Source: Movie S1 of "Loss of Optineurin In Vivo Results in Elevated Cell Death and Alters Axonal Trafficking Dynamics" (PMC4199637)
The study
Optineurin is an adaptor protein whose gene is mutated in some cases of ALS and glaucoma. The authors compare wild-type zebrafish embryos with embryos lacking maternal and zygotic Optineurin, and ask whether cell defects reported in cultured cells also occur in the living animal.

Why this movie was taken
It is the wild-type example for the vesicle trafficking assay. A small bolus of Texas Red dextran was injected into the posterior spinal cord of an anaesthetised 2-day-old embryo mounted on its side in agarose, and an area anterior to the injection site was filmed. Dextran is known from earlier work to be endocytosed and carried retrogradely in axons. Grey signal is Texas Red dextran, in bright puncta and faintly along longitudinal spinal axons. Single panel; anterior left, dorsal up. Stated field 50 µm × 50 µm (the file's frame is not square); one image every 5 s, 19 min 55 s in total. The file contains repeated frames. The embryo may drift.

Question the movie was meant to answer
How do individual dextran puncta behave over time along the spinal axons of a wild-type embryo?

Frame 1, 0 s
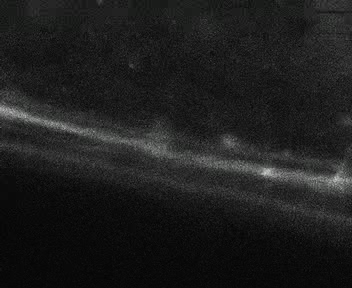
Longitudinal axons of the spinal cord are carrying dextran away from the posterior injection site, and at least two tracts are already labelled: a strong one, and a fainter one running parallel on its ventral side. Neurons are known to take up dextran by endocytosis, probably helped here by axons damaged at the injection. Some of it is enclosed in endosomes, which dynein pulls along microtubules toward the cell body, while kinesins pull the opposite way. For axons descending from the hindbrain or anterior cord, retrograde travel is anterior; in ascending axons the same direction would be anterograde, and the label alone does not separate them.

The dim, continuous signal along each tract probably combines dextran free in the axoplasm with carriers too small or too numerous to resolve. One compact punctum stands out on the main tract in the posterior half, a likely endosome or cluster of them. A second brightening near the posterior edge sits where a faint process seems to meet the tract, so it could be a branch point or varicosity. The hazier patches just dorsal to the tract may be out-of-focus axons or cell bodies. The movie will test which puncta move, in which direction, and how steadily; one frame cannot say whether any is moving.

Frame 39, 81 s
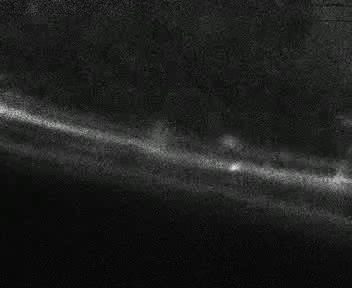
The bright dextran carrier is being transported anteriorly, away from the injection site, along the main tract. It has covered roughly 4.6 µm and stayed compact, while the dorsal hazy patch and the posterior brightening kept their positions, so embryo drift cannot explain the shift. Diffusion would spread free dextran rather than carry an intact spot steadily one way, so this is most likely an endosome, or a cluster, pulled by motors along microtubules: dynein if the axon descends from the hindbrain or anterior cord, kinesin if it ascends.

The carrier is further anterior in every new picture, by about 1.9, 1.9 and 0.9 µm, with no reversal and no true hold. A new picture appears only about every 21 s of the stated clock, so the stops in between are repeats and shorter pauses or bursts are hidden. The net speed, about 0.07 µm/s, is well below the 1.35 µm/s reported for one retrograde cargo in zebrafish lateral line axons [PMC3585007]. Hidden pauses could explain this. If successive pictures were really the 5 s captures, the speed would be about four times higher. The stationary posterior brightening fits a branch point or varicosity better than a moving carrier.

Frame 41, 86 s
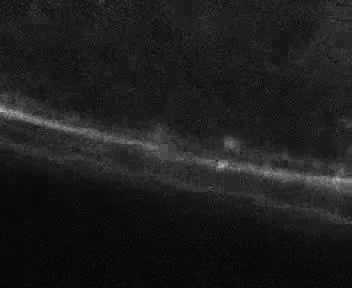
The main-tract axon has carried its dextran carrier about 1.7 µm further anteriorly, while the dorsal hazy patch and the posterior brightening stay within a fraction of a micrometre of their places. Active transport within the axon therefore explains the step better than embryo drift does. The stillness just before it was the same picture repeated, so neither a pause nor a sudden burst has been seen.

The step is as large as the earlier ones and, spread over the roughly 21 s between new pictures, averages about 0.08 µm/s. The carrier has therefore made four successive advances of 0.9–1.9 µm, which suits either fairly even slow travel or short fast runs broken by stops too brief to catch. Motors that bind and release, or an opposing motor, could produce the second pattern, but this movie cannot yet separate the two. The carrier looks dimmer now, but block compression spoils the comparison, so this is not evidence of dextran loss or of the endosome splitting.

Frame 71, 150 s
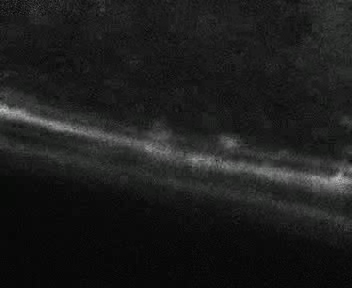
The axon keeps moving the dextran carrier anteriorly, with no reversal: it advances about 1.4 µm, then 0.8 µm, then another 1.8 µm, one advance in each new picture. The dorsal hazy patch shifts by less than half a micrometre, so drift explains little of this. Over about 64 s the net speed is again near 0.06 µm/s, consistent with sustained motor-driven transport in one direction. Because the carrier has progressed in every picture so far, it has not been seen to pause for as long as 21 s. The unequal advances hint at briefer pauses or changing speed between pictures, but slow, fairly even travel would also fit.

The carrier's signal is now a broad brightening rather than a compact spot. Both tracts also look wider and softer, so a focus change is likelier than dextran release or carrier breakup. Another brightening lies further anterior, where a hazy process meets the tract; it could be a varicosity, a branch point or a separate carrier.

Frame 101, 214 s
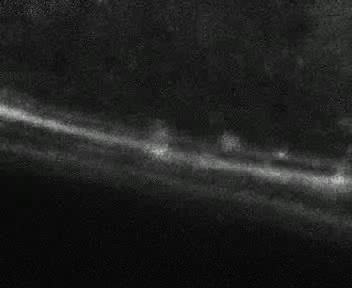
The axon continues to move the dextran carrier anteriorly, now delivering it to the place where the hazy process meets the main tract. It covers about 5 µm in 64 s (roughly 0.08 µm/s) in advances of about 2.2, 2.0 and 0.7 µm, with no reversal, while the dorsal patch holds its position. The last advance could mean slowing at a crowded varicosity or branch point, but the two signals now overlap and the carrier's position is uncertain. The junction itself has stayed put, so it is probably a fixed structure rather than a separate carrier, as I had left open.

A second carrier is being brought in by the thin process running just dorsal to the main tract. It is a faint spot near the posterior edge at 171 s, a compact punctum about 4 µm further anterior at 193 s, and another 1.4 µm on at 214 s. This process is therefore probably another dextran-carrying axon, and its punctum a second endosome moved by motors. It entered from the injection side, and its uneven advances suggest a varying speed, although three pictures are few.

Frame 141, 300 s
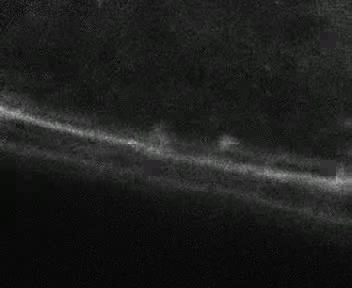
Both dextran carriers keep moving anteriorly, the dorsal one about twice as fast. On the main tract, the axon carries the first one through the junction and out the other side. It covers about 4 µm in 86 s (roughly 0.05 µm/s), and the bright base of the junction fades as it leaves while the hazy process stays put. That fixed structure therefore did not trap the carrier for good, and most of the brightness there at 214 s was the carrier itself. The carrier is slowing, with its last two advances only about 0.4 µm each.

In the thin dorsal axon, the second carrier covers about 8 µm in the same time (roughly 0.1 µm/s), in advances near 4.1, 1.7, 1.6 and 0.9 µm. It lies against the dorsal hazy patch at 257 s, overlaps it at 278 s and brightens its anterior side at 300 s, so it is probably passing alongside rather than stopping there. The two axons' carriers speed up and slow down at different times, which suits motors acting on each endosome separately, perhaps dynein on both.

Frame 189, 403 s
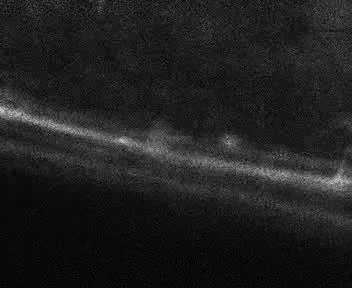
The main-tract axon has nearly stalled its dextran carrier, while the thin dorsal axon carries its own clear of the dorsal patch. The main carrier gains only about 1.2 µm anteriorly over 86 s (roughly 0.01 µm/s, about a quarter of its last speed). It barely moves in the pictures up to 343 s, then gains about half a micrometre in each of the next two, while the junction and dorsal patch stay put. Five different pictures cover this stretch, so the near-stall is real. Intermittent transport now fits better than the even travel I allowed at 150 s. Opposing motors, weak motor attachment or a local obstacle could cause it. The carrier remains a compact spot, so nothing suggests it has broken up.

In the thin dorsal axon, the carrier leaves the anterior side of the patch after 321 s and appears as a dimmer, broader spot nearly 5 µm further on at 343 s. It advances another 1.4 µm and then scarcely moves between 364 and 385 s. The faint streak near the junction is probably this carrier. It was therefore not captured at the patch, and its dimming may reflect the axon leaving focus.

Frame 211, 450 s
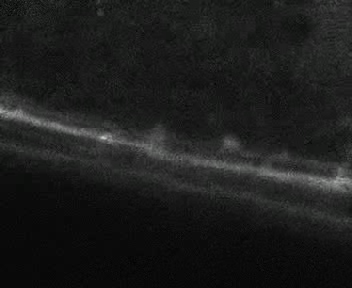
The main-tract axon releases its dextran carrier from the near-stall: the carrier is about 2 µm further anterior in the picture that begins near 407 s, while the junction and dorsal patch stay put. It then gains only about 0.4 and 0.2 µm in the next two pictures, so the release is brief. The average over the advance is about 0.09 µm/s; any faster run within it is hidden between pictures. The same endosome, or cluster, can therefore still move after stalling, which fits motors re-engaging or an obstacle clearing better than lasting loss of motor activity. The carrier remains a single compact spot and has not reversed, so a prolonged tug-of-war with opposing motors is possible but not shown.

In the thin dorsal axon, the second carrier keeps travelling anteriorly. It passes the junction at 407 s, is smeared and hard to place at 428 s, and at 450 s a hazy spot lies just dorsal to the main-tract carrier, about 10 µm from its place at 385 s. If this is the same carrier, it averaged roughly 0.15 µm/s and has caught up with its neighbour, so the slowing on the main tract is local to that axon.

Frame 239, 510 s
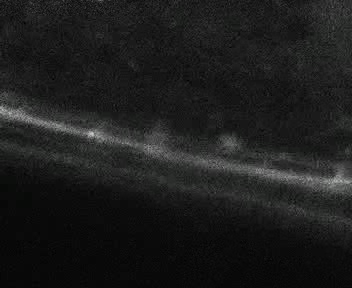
The main-tract axon holds its dextran carrier and then moves it on again. The carrier gains only about 0.2 µm between the pictures at 450 and 471 s, then about 1.6 µm by the picture at 493 s (near 0.07 µm/s on average), while the junction and dorsal patch stay put. Together with the two small gains before it, this hold spans several different pictures, so it is real and not a product of repeats.

The thin dorsal axon has also nearly stopped its carrier. The hazy spot beside the main carrier gains only about half a micrometre, and is left behind when the main carrier advances, so it is a separate structure rather than the main carrier's halo. Both axons thus transport intermittently. Motors may engage briefly and then let go; vesicle precursors in worm motor axons pause mostly at microtubule ends [PMC7873188], so waiting to switch tracks is another possible cause. The main carrier stays a single spot.

The faint brightenings posterior to the dorsal patch do not become trackable puncta, so they are not supported as new carriers.

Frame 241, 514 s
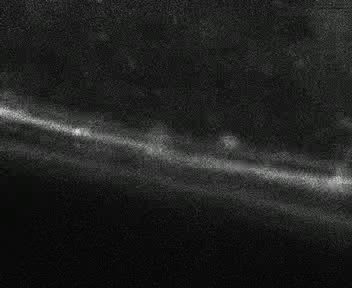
The main-tract axon keeps its dextran carrier running: it gains about 2 µm in this new picture, after about 1.6 µm in the previous one, while the junction and dorsal patch stay put. The apparent 15 s rest between the two was a single repeated picture, so the two advances may belong to one run of more than 3 µm. Averaged over the roughly 21 s between pictures this is about 0.09 µm/s, close to the carrier's pace at the start, so its motors have recovered after the stall. My picture of 1–2 µm runs ending in motor release is therefore less secure.

The hazy carrier in the thin dorsal axon also starts forward again, by roughly 1.7 µm.

The main carrier has a bright leading end and a short trailing streak. It could be a stretched endosome or a cluster pulling apart, but motion during the scan or compression residue could look the same. The posterior varicosity or branch point looks brighter. Another carrier may be arriving there, but the dorsal patch and tracts sharpen too, so a focus or image-quality change is likelier.

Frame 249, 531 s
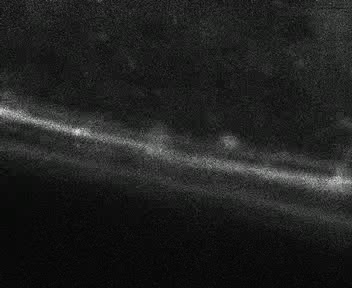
The main-tract axon shows nothing new about its dextran carrier: this is still the picture that appeared at 514 s, repeated, so the carrier's unchanged place does not mean it paused. The changes in texture come from compression refining the same picture, and the dorsal patch, the junction and the hazy carrier in the thin dorsal axon are equally unchanged. Nothing can be said here about motors detaching or the endosome waiting at a microtubule end.

The refined picture does help with the carrier's shape. The trailing streak I noted at 514 s has weakened, leaving mainly one compact spot, and no second punctum separates from it. Since no new time has passed, the streak was largely compression residue, and there is no evidence here for an endosome being stretched or a cluster pulling apart.

No carrier emerges from the posterior varicosity or branch point, so its brightening remains unsupported as an arrival.

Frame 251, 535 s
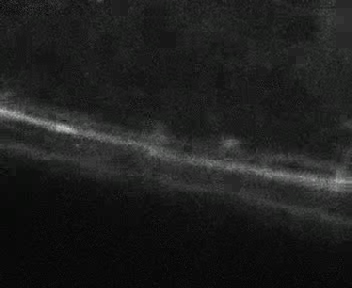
The main-tract axon moves its dextran carrier anteriorly again, by about 2.1 µm in this new picture, while the junction and dorsal patch stay put, so drift is not responsible. The average is about 0.1 µm/s, much like the previous advance. This is the third sizeable advance in three successive pictures, so the carrier is now making steady headway and no hold separates the steps. Sustained engagement of one motor type would explain it, although stops shorter than the gap between pictures would be missed.

The thin dorsal axon advances its hazy carrier by a similar distance, roughly 2 µm, leaving it about 2 µm behind the main one. The two carriers move together here, but they have behaved differently before, so this need not be a shared cause.

No punctum remains at the main carrier's old position, so it seems to have left whole. It looks stretched along the axon, but the picture is softened by compression, so an endosome drawn out by its motors is only a guess.

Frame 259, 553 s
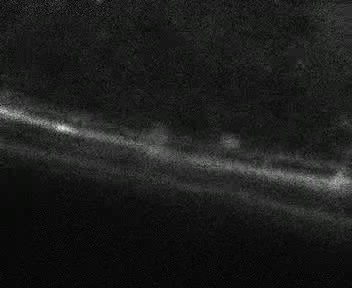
The main-tract axon again shows the same picture as at 535 s, repeated, so its dextran carrier cannot be said to have held still. The apparent rest adds nothing about motors letting go or the endosome waiting at a microtubule end, and the unchanged junction and dorsal patch are just as uninformative.

The carrier has become compact without any time passing, as the picture sharpened. Its stretched look at 535 s was therefore blur or compression rather than an endosome drawn out by its motors. The posterior varicosity or branch point also becomes clearer for the same reason, so an arriving carrier remains unsupported.

The sharper picture does confirm the second carrier: in the thin dorsal axon a faint, broad spot lies just behind and dorsal to the main carrier, well anterior to the dorsal patch it passed earlier. It is dimmer and wider than the main carrier, probably because that axon lies slightly out of focus.

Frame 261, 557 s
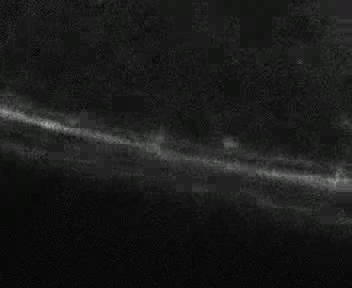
The main-tract axon moves its dextran carrier about 2.2 µm further anteriorly while the junction and dorsal patch stay put. No bright spot remains at the old position, so the carrier probably left whole. Since the picture at 493 s it has gained roughly 6 µm in three even advances without reversing, a net speed near 0.1 µm/s and several times that of the earlier near-stall. Sustained engagement of one motor type, with little effective opposition, probably explains this. Steady travel and short fast runs with brief stops remain equally possible between pictures.

The thin dorsal axon, by contrast, does not move its carrier this time. Its spot stays where it was while the main carrier draws away, so whatever stopped it did not affect the neighbouring axon.

The main carrier looks dim and elongated again, but the whole tract loses detail as a new picture is first drawn, so this does not show dextran loss or splitting.

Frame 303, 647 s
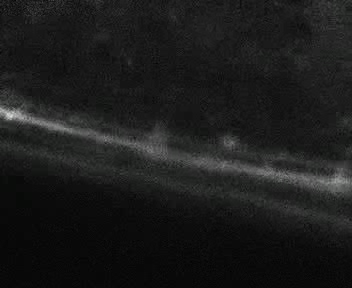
The main-tract axon carries its dextran carrier on its longest advance yet, then stalls it just inside the anterior edge of the field. The carrier gains about 3.5 µm by the picture at 578 s (roughly 0.16 µm/s) and another 1.7 µm by 600 s, while the junction and dorsal patch stay put. It then makes no measurable progress in the pictures at 621 and 642 s.

This hold spans three different pictures, so it is real, and truly intermittent transport fits better than steady travel throughout. Advances are also not limited to 1–2 µm. Motors may have detached or met opposition, or the endosome may be waiting at a microtubule end. Hazy dextran signal beside the stall could mark a branch or nearby cell body, but any role in stopping it is a guess. The carrier is still a single compact spot.

The thin dorsal axon keeps its carrier stalled too, about 11 µm behind the anterior edge, with no net advance beyond half a micrometre. Both carriers are now stopped at different places, perhaps by chance. No carrier emerges from the posterior branch point.

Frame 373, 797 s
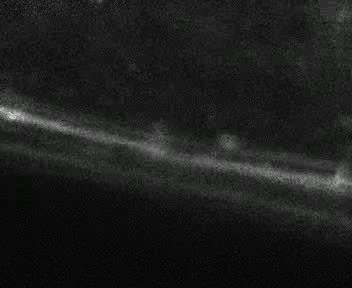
The main-tract axon has kept its dextran carrier near the anterior edge of the field, while the thin dorsal axon ends its own carrier's stall and sends it out of the field. With the hold already seen before 647 s, the main carrier has been stopped for about 190 s, the longest stall on that tract, confirmed by ten different pictures. It slips back posteriorly by roughly 0.6 µm at 750 s, near the limit of measurement and without a lasting return. Motor detachment, balanced opposing motors or docking at a local swelling could explain the stall. Because the spot is rather broad and beside a fixed hazy signal, the carrier could also have left, leaving a dextran-filled varicosity behind.

The dorsal carrier stays put until about 728 s, ending a stall that also lasted about 190 s. It then advances about 3.3 µm by 750 s and 5.1 µm by 771 s, its fastest travel (about 0.2 µm/s), and is gone by 792 s. A long stall therefore does not disable an endosome's motors. Its neighbour stays stopped meanwhile, so the release was specific to one axon.

At the posterior structure, a thin process meets the tract at a steady position, which favours a branch point.

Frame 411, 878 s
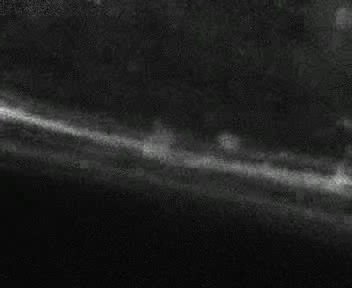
The main-tract axon ends the long stall and moves its dextran carrier anteriorly, probably out of the field. The bright spot starts about 1.8 µm inside the anterior edge, is about 1.4 µm further on and touching the edge in the picture at 814 s, and has left only a faint trace at the edge by 835 s, while the dorsal patch and junction stay put. By 878 s only tract-like signal remains there. This weakens my suggestion at 797 s that the carrier had already gone and left a filled varicosity, and it argues against permanent docking. The average exit speed, at least 0.06 µm/s, resembles the carrier's ordinary advances, so motors re-engaging or a track change are enough to explain it; the edge hides what follows.

A small brightening lies on the main tract posterior to the dorsal patch around 770–835 s but makes no clear progress; it could be a paused carrier or a varicosity. The junction base looks brighter at 878 s only as a new, softened picture is drawn, so a new arrival there is unproven.

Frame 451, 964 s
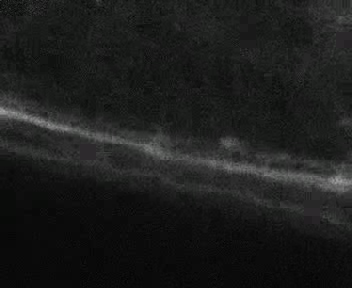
The main-tract axon shows no new bright dextran carrier crossing the field in these 86 s, covered by about five different pictures, and the one that left at the anterior edge does not come back. Nor does any carrier follow along the thin dorsal axon. Delivery of large, bright carriers past this stretch is therefore infrequent, although small or dim endosomes could still be moving unresolved. Both tracts stay continuously labelled after the carrier's exit, as expected if their dim signal comes from dextran free in the axoplasm or from many unresolved carriers.

The junction base returns to its usual brightness without releasing a punctum in either direction, so a new arrival there is not supported. The faint brightening posterior to the dorsal patch fades without steady progress, which makes a small varicosity or image texture likelier than a moving carrier. The dorsal patch and posterior branch point also hold their places. They dim at 964 s, but the whole image loses detail, so this does not show dextran loss.

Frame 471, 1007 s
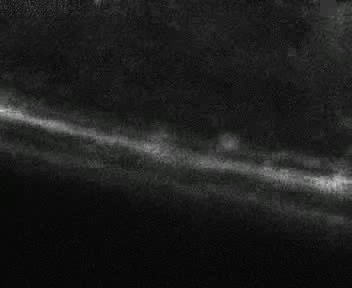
The main-tract axon is probably receiving new dextran carriers from the injection side, the first since the last one left. A brightening appears at the posterior edge, just behind the branch point, in the picture that lasts from 964 s. At 985 s a bright spot sits at the branch point, with a dimmer one about 4 µm ahead of it. By 1007 s bright signal extends about 3 µm anteriorly from there, while the dorsal patch and junction stay put, so drift is not responsible. An endosome arriving along the tract and continuing anteriorly would do this, and the early brightening behind the branch point makes entry from the thin process less likely. If so, bright carriers on this tract arrive many minutes apart.

The dimmer spot may be a second carrier running ahead: a weak brightening lies about 5 µm further anterior at 1007 s. However, the bright spot is barely separated from the branch point, compression is blocky, and only two pictures show the pair. Dextran collecting in a fixed swelling remains possible. A discrete spot continuing anteriorly would settle it.

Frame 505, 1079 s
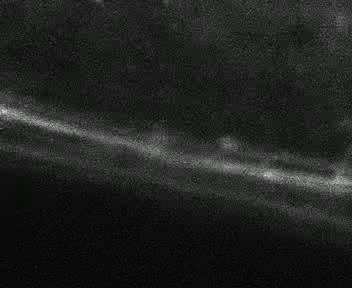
The main-tract axon does carry a second bright dextran carrier: a discrete punctum leaves the posterior branch point and travels anteriorly, the test I set at 1007 s. It covers about 7.6 µm by the picture at 1071 s without reversing, while the dorsal patch and branch point hold their positions. The branch point dims to its usual level, so its recent brightness was mostly this carrier passing through.

Net speed is about 0.12 µm/s, in three even advances of 2.3–2.8 µm, one per new picture. No hold is seen, and the pace resembles the first carrier's faster phase. Steady motor-driven travel would fit, as would runs with stops too short to catch.

A dimmer, broader brightening runs ahead of it at a similar speed. It gains about 7.5 µm over the same pictures, always anteriorly and always 4–6 µm in front, so it is probably a third, smaller or less focused carrier on this tract. Two endosomes travelling in close succession after minutes without any suggests that carriers can arrive in groups, though one pair is thin evidence.

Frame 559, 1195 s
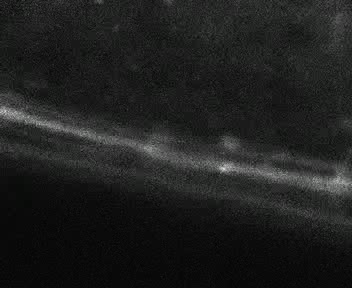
The main-tract axon keeps transporting its second bright dextran carrier anteriorly, but at about half its earlier net speed: roughly 6 µm in just over 100 s, near 0.06 µm/s. The punctum does not move measurably between the pictures at 1071 and 1092 s. It then advances about 1.6, 1.6, 1.7 and 1.3 µm in the next four, without reversing, while the dorsal patch and branch point stay put. One hold of about 21 s is therefore supported, followed by even progress; the other apparent rests are repeated pictures.

This carrier pauses far less than the first one did, so long stalls are not the rule for every endosome on this tract. Both keep one direction, as expected if one motor type dominates, with brief detachment or waiting at a microtubule end possible during the hold. It remains a single spot, with no sign of splitting.

The dimmer carrier ahead leaves only a faint, spread-out trace at 1092 s and cannot be followed further; it may have left focus. The branch point broadens at the end, but nothing leaves it.

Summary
Spinal axons near the injection are already labelled with dextran at 0 s. Their dim continuous signal is probably free dextran or many unresolved carriers, while bright puncta are probably endosomes, or clusters of them, hauled along microtubules by motors. The first carrier starts in the posterior half of the main tract and travels about 37 µm anteriorly to the edge of the field by about 814 s, a net speed near 0.045 µm/s. It passes the fixed junction by 300 s, slows from about 257 s, nearly stalls from 300 to 385 s and again around 428–471 s, then gains about 13 µm from 471 to 600 s. It stalls for about 190 s near the anterior edge before leaving. A dimmer carrier enters the thin dorsal axon by 171 s, passes the dorsal patch, stalls from about 535 to 728 s, and leaves anteriorly after 771 s, about 44 µm in 600 s; its path is least certain around 428 s. A second bright main-tract carrier arrives from the posterior edge, passes the branch point by 1007 s and has moved about 17 µm by the end, probably with a dimmer one ahead of it. Dim label persists throughout.

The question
Individual puncta move anteriorly, away from the injection site, gaining up to about 5 µm between new pictures, with holds from about 20 s to over 3 min. None makes a sustained reversal or splits. Comparing 0, 300, 531 and 797 s shows the first carrier's progress against the stationary dorsal patch; 1079–1195 s shows the second. The movie answers clearly on direction and on the long stalls, but only partly on speed and pausing. The file contains only 56 different pictures, each repeated for about 21 s of the stated clock, where 5 s imaging would give about 240. Shorter stops are therefore invisible. If the pictures are consecutive 5 s captures instead, every speed is about four times higher and every hold four times shorter. The anterior direction suits dynein in descending axons, but neither axon identity nor motor is shown. One wild-type embryo cannot reveal what Optineurin does.

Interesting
First, two carriers in neighbouring axons each stall for many pictures yet keep their direction. Motors may detach, or the endosome may wait at microtubule ends without effective kinesin opposition. I am fairly sure of the long stalls, but not their cause. Faster imaging with labelled microtubules and partial dynein or kinesin inhibition would help.

Second, those two long stalls overlap from about 600 to 728 s, at sites roughly 9 µm apart, but end at different times. This could be chance, separate local obstacles, or a shared change in the cord; confidence is low, because each site was seen to stop only one carrier. A wider field would show whether later carriers stop at the same places, and labelled mitochondria and membranes could identify an obstacle.

Third, after minutes with none, a bright carrier and probably a dimmer one follow each other along the main tract. Carriers may be released in groups from the uptake site, or collect behind a slow point outside the field. The bright one's arrival is fairly secure; the pairing is less so. Filming from the injection site forward, with sparse single-axon labelling, would test this.

